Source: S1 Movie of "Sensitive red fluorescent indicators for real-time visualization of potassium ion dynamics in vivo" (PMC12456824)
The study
The authors engineer red fluorescent potassium indicators by inserting a bacterial-type potassium-binding domain (Hv-Kbp) into the red fluorescent protein mApple, and test them in solution, cultured cells, brain slices and mice.

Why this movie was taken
It is part of the characterisation of one indicator, RGEPO1, in cultured human HEK293FT cells. The sensor carries an Asp leader peptide and a PDGFRβ transmembrane anchor, meant to display it on the outer face of the plasma membrane, where it is exposed to the bath. Red is the fluorescence of the sensor, the only marker shown; its intensity is the readout for extracellular potassium. The cells are challenged with 20 mM KCl. The moment of KCl addition is not marked in the first or last frame or given in the caption, and it is not stated whether a washout is included. Single panel, confocal, 20–25 °C. 36 frames; the printed clock runs from 0 to 105 s, so about 3 s apart. Scale bar 5 µm.

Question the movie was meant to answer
Where in the cells is the sensor signal, and does it change, how and when, during exposure to KCl?

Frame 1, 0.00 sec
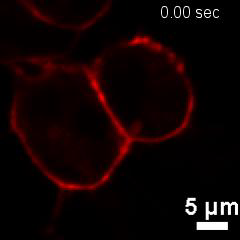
These HEK293FT cells are carrying RGEPO1 on their plasma membranes, where it should report potassium just outside the cell. The sensor joins a potassium-binding Hv-Kbp domain to mApple. Potassium binding is thought to change the protein's shape and the surroundings of the chromophore, making it brighter. Mammalian cells generally keep potassium high inside (around 140 mM) and low outside, so an outward-facing sensor should sit largely unbound until the bath is enriched. Adding 20 mM KCl should therefore brighten the existing membrane outline without moving the protein, while also depolarising the cells.

RGEPO1 already outlines two touching cells and part of a third, and their interiors are nearly dark, so most of the detectable sensor has reached the surface. The faint internal haze may be sensor in secretory or endocytic compartments, or out-of-focus membrane. The shared border is bright, probably because two labelled membranes lie too close to resolve. Brighter patches on the smaller cell's free edge are probably folds or sensor clusters, so they need not mean more potassium there. A thin labelled process extends from the larger cell. This is presumably the low-potassium baseline, but one frame cannot confirm that, and surface outlines alone do not prove which way the sensor faces.

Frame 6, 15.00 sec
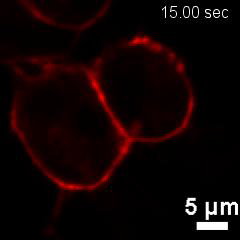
RGEPO1 has not visibly responded over these 15 s: the free membranes, the shared border and the edge of the third cell all hold their brightness to within frame-to-frame flicker. The potassium the sensor meets has therefore probably stayed at its starting level, with the KCl not yet added or not yet at the cells. This supports reading the first frame as baseline, though a sensor already at a steady bound level would look equally flat.

The steadiness also shows that bleaching is slight at this sampling rate, so a later rise or fall across all the membranes could not easily be blamed on drift. The bright patches on the smaller cell's free edge stay in place, which fits stable folds or sensor clusters better than passing potassium hot spots. The cells keep their shape and their dim interiors, with no visible movement of sensor between the surface and internal compartments.

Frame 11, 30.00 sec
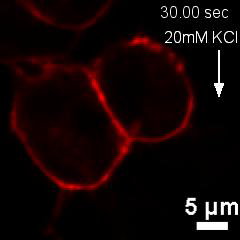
The cells are only now being challenged: the label marks 20 mM KCl at 30 s, and RGEPO1 has not yet brightened on the free membranes, the shared border or the third cell. This settles the point left open earlier, since the flat signal up to here is the pre-addition baseline. The outlines are within about 1% of their brightness at 15 s, so bleaching is negligible and nothing resembling a response has begun.

A missing response in the marked frame says little about the sensor itself. The added potassium must first mix through the bath and cross the thin unstirred layer at the cell surface, which probably takes longer than diffusion over these few micrometres. Only then can it bind Hv-Kbp and alter the mApple chromophore. If the sensor faces outward, exposed membrane should brighten first or together with the shared border, where the narrow cleft could slow potassium's entry.

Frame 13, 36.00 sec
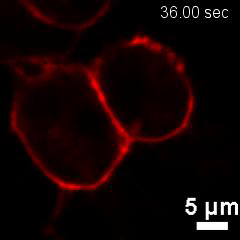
RGEPO1 is probably beginning to respond to the added potassium. At 33 s the membranes still look like baseline, but by 36 s the free edges of both main cells, their shared border and the third cell's edge are all slightly brighter. The step is small and rests on one frame, so the next frames must show whether it holds. The delay of 3–6 s after the mark fits potassium mixing through the bath and then binding Hv-Kbp, though the movie cannot separate delivery from sensor kinetics.

The outlines and the bright patches stay in place and the interiors remain dark, so sensor already at the surface is probably brightening, rather than new sensor arriving by exocytosis. The shared border shows no clear lag. My earlier idea of slow entry there was a weak test: potassium should diffuse through a cleft a few micrometres deep in well under a second, too fast for this sampling.

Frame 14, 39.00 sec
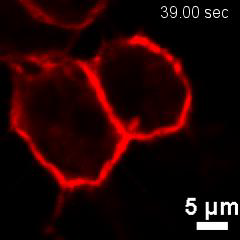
RGEPO1 is now responding strongly: within one 3 s interval, the sensor at least doubles its brightness along much of both main cells' free edges, confirming the tentative rise at 36 s. The shared border brightens too, and its brightest stretches reach display saturation, so the full rise there cannot be read. The third cell's edge and the thin process look fainter, but they started fainter and rise about 1.5- to 2.3-fold, so all these surfaces are probably meeting the potassium within the same few seconds.

The interiors stay much dimmer than the outlines, though their haze also rises by more than half. A rise in step with the surface fits out-of-focus plasma membrane above and below the section better than new sensor being delivered. It also favours an outward-facing sensor, since an inward-facing one would already meet high cytosolic potassium.

The cells now begin to change shape, one frame after the first brightening: free edges draw inward by up to about 1 µm and become angular, and the sections of both main cells lose about 7% of their area. Added salt may be pulling water out osmotically, though flow or a focus shift could contribute. Wrinkling could concentrate membrane and add some brightness, but the small first rise came before any measurable movement, so it cannot explain the whole response.

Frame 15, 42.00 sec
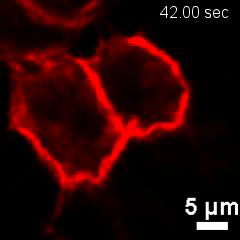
The cells keep shrinking while RGEPO1 stays strongly bright, so potassium remains high at their surfaces. The sections of both main cells lose another 8–9% of their area in 3 s, making about 15% in all, and the third cell's lower edge pulls back too. The main outlines are near display saturation, but the less saturated third cell still brightens, so the response has not finished. The larger cell's lower membrane buckles inward by about 1 µm between two corners that hardly move, one at the base of the thin process. The smaller cell's lower edge also turns concave. Fixed corners with sagging membrane between them suggest volume loss against adhesion points.

If 20 mM KCl were simply added to normal medium, it would raise osmolarity by about 40 mOsm, enough for only modest shrinkage; HeLa cells lost only about 12% of their volume in 100 mM sucrose (PMC8649806). Shrinkage this marked may mean that a more concentrated KCl stream is passing before it mixes, which would also drive the sensor hard.

The shared border is now bent too, so folding may add to its signal. The haze within both main cells grows by about half. It probably comes from surface membrane above and below the section, brought closer to focus or tilted as the cells shrink, rather than from sensor internalised within 3 s.

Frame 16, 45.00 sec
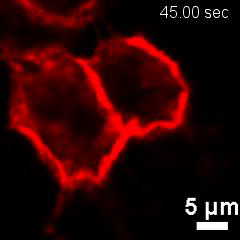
The cells' shrinkage is slowing while RGEPO1 stays bright, so the surfaces are still bathed in raised potassium. Membranes that moved by up to about a micrometre per frame between 36 and 42 s now mostly shift by only about 0.2–0.4 µm, and the sections lose a further 3% of their area. The larger cell's lower membrane keeps its inward buckle between the same two corners, and the smaller cell's concave lower edge barely changes. If osmosis is the cause, most of the water has probably left, and the cells are nearing balance with the bath. Active volume recovery generally takes minutes, so it should contribute little yet.

A brief concentrated KCl stream should be followed by dimming and re-swelling as it mixes; neither has begun, so that idea remains untested. The less saturated third cell is still brightening, by roughly 10%, so surface potassium or its binding may not yet have levelled off.

The haze inside both main cells strengthens by nearly a third, and the shared border broadens near where the two cells' lower edges meet. Both probably reflect surface membrane tilting, folding or coming nearer to focus as the cells lose volume, rather than sensor entering the cytoplasm.

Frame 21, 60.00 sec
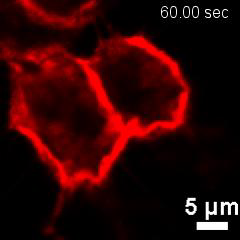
The cells reach their smallest size at about 48–51 s, with the sections of both main cells roughly 18–19% smaller than at rest, and then begin to regain a little area, about 2% by 60 s. The change is small but steady, and the membranes of both main cells and the third cell all move outward, in different directions, so sideways drift cannot explain it. A slow focus change could contribute. If volume is returning, some of the lost water is probably coming back, either because a local salt excess is mixing away or because the cells are gaining ions.

RGEPO1 stays bright throughout. The main outlines are too close to saturation to follow, but the dimmer third-cell edge and the thin process brighten by a further 10–25%. Potassium around the cells has therefore probably stayed raised, with no sign of washout, appreciable bleaching or sensor loss from the surface. The early re-swelling revives my idea of a brief concentrated KCl stream, but the absence of dimming does not support it unless the sensor is already near its own saturation.

The larger cell's buckle, the smaller cell's concave edge and the broadened border junction all persist. The cells are presumably still depolarised, which this sensor does not report.

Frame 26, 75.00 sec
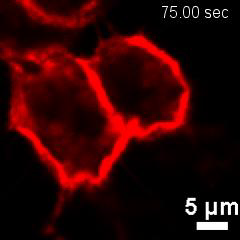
The cells continue a slow re-expansion while RGEPO1 stays bright: from 60 to 75 s the sections of both main cells gain about another 2%, recovering about a sixth of the area lost. The larger cell's buckle and the smaller cell's angular edge remain but are slightly relaxed. This is slow compared with the shrinkage, which took about 12 s, so it looks less like simple reversal of the first water loss and more like gradual mixing of salt in the bath or slow ion uptake. The movie cannot tell these apart.

The surfaces have now stayed bright for over 35 s, and the dimmer third-cell edge and thin process are marginally brighter than at 60 s, so potassium there is probably still raised. The simplest reading is that bound and free sensor are near balance with a bath whose volume is too large for cellular potassium uptake to deplete noticeably.

The haze inside the main cells falls by about 5–10% over the same interval. It gives no sign that depolarisation or shrinkage is driving sensor into the cells. As the cells refill, membrane above and below the section may be moving away from focus, though bleaching could contribute. Without a fall in potassium, the movie still cannot show whether RGEPO1's response reverses.

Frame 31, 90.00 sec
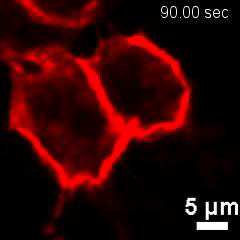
The cells keep slowly re-expanding from 75 to 90 s, by about another 2%, and have now regained roughly a quarter of the area lost. The larger cell's buckle grows shallower while its two corners stay in place, as expected if returning water pushes membrane outward between adhesion points.

RGEPO1 stays bright, and potassium at the surfaces has probably been raised for about 50 s. The third-cell edge and the thin process, which are not saturated, creep up by a further 5–10%, so the sensor shows no sign of losing its response and no washout is evident. The creep may reflect more bound sensor or membrane coming into focus as the cells change shape. The haze inside the larger cell dims by about 8% as these edges brighten, so general bleaching is an unlikely cause; upper and lower membrane moving out of focus fits better.

Raised outside potassium generally favours KCl entry, which brings water in and swells cells as fast as chloride can follow. Such entry, mixing of a local salt excess, or early active volume recovery could each explain the re-expansion, and a potassium sensor at the surface does not distinguish them.

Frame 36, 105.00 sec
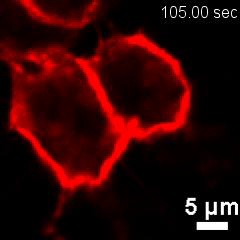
RGEPO1 stays bright to the end of the movie, over 60 s after the response became clear, so potassium at the cell surfaces probably never fell. The thin process holds steady, the third-cell edge rises slightly at most, and no washout is evident, so reversibility remains untested here. The signal stays on the plasma membranes, and the interior haze continues to fade, which supports brightening of sensor already at the surface.

The cells are still smaller and more angular than at rest, but they end partly re-expanded: about a third of the lost area has returned since 51 s, leaving the sections of both main cells about 12–13% below their starting size. The larger cell's buckle has lost about half its depth, with some 0.2 µm of that since 90 s. The steady outward movement of all three cells' edges suggests that water is returning slowly, although one optical section cannot measure volume or exclude a slow focus change.

The timing and location fit an outward-facing sensor binding added potassium. A first rise of about 12% came before any measurable shape change, but most of the brightening coincided with shrinkage, so membrane folding could have added to it. An equally concentrated NaCl challenge would help separate potassium binding from effects of osmolarity and chloride.

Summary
RGEPO1 couples a potassium-binding Hv-Kbp domain to mApple, so binding is expected to brighten sensor already on the plasma membrane. From 0 to 30 s it outlined the HEK293FT cells steadily, with nearly dark interiors. The label marks 20 mM KCl at 30 s. At 36 s the sensor was about 12% brighter on every labelled surface, before any measurable shape change; the main rise came between 36 and 39 s, when many main outlines neared display saturation. The less saturated third-cell edge reached about two to four times its baseline by 45 s and crept up further to 105 s. The haze inside the cells rose about 3.5- to 4-fold alongside, probably as out-of-focus surface membrane, then faded by about a fifth.

The cells shrank from 39 s, their edges drawing in by up to about 2 µm and the sections of both main cells losing roughly 18–19% of their area by 48–51 s. They then re-expanded slowly and regained about a third of that loss by 105 s. Osmotic water loss and partial return are likely, but flow or focus could contribute.

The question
The movie answers this partly. It is clear on location: the sensor is mainly on the plasma membrane, including the shared border and thin processes, before and after KCl. It is also clear that the signal rises, starting within 6 s of the mark and mostly at 6–9 s, and stays high for over 60 s. Mixing time and sensor kinetics cannot be separated. The rise fits outward-facing sensor binding potassium, and its first step preceded shrinkage, but most of it overlapped with shrinkage and folding and there is no NaCl control. Saturation prevents reading its full size. Without a washout, reversibility is untested here; in the study's astrocyte movie of the same surface sensor, the signal climbs during a KCl series and later falls back near its starting level.

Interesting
1. The cells shrink within about 12 s and then re-expand several times more slowly. The shrinkage seems large for about 40 mOsm: HeLa cells lost only about 12% of their volume in 100 mM sucrose (PMC8649806). This may mean local KCl briefly exceeded 20 mM, with re-expansion as it mixed, or that the cells gained KCl. I am confident of the shape changes, but not their cause. Matched NaCl or mannitol, an isosmotic potassium-for-sodium swap, a flow-only control and z-stacks would test it.

2. The larger cell's lower membrane buckles between two nearly fixed corners, one at the base of the thin process, and the buckle loses about half its depth as the cell re-expands. The corners could be adhesion points resisting volume loss. Confidence is moderate; imaging paxillin and actin, or weakening adhesion beforehand, would test it.

3. Faint strands become visible beside the larger cell and between the third and smaller cells from about 39–42 s, as the facing edges pull back. They could be retraction fibres drawn out by the shrinkage, or existing processes made visible by brighter sensor or a focus change. Confidence is low; a potassium-insensitive membrane marker imaged in 3D would distinguish these.

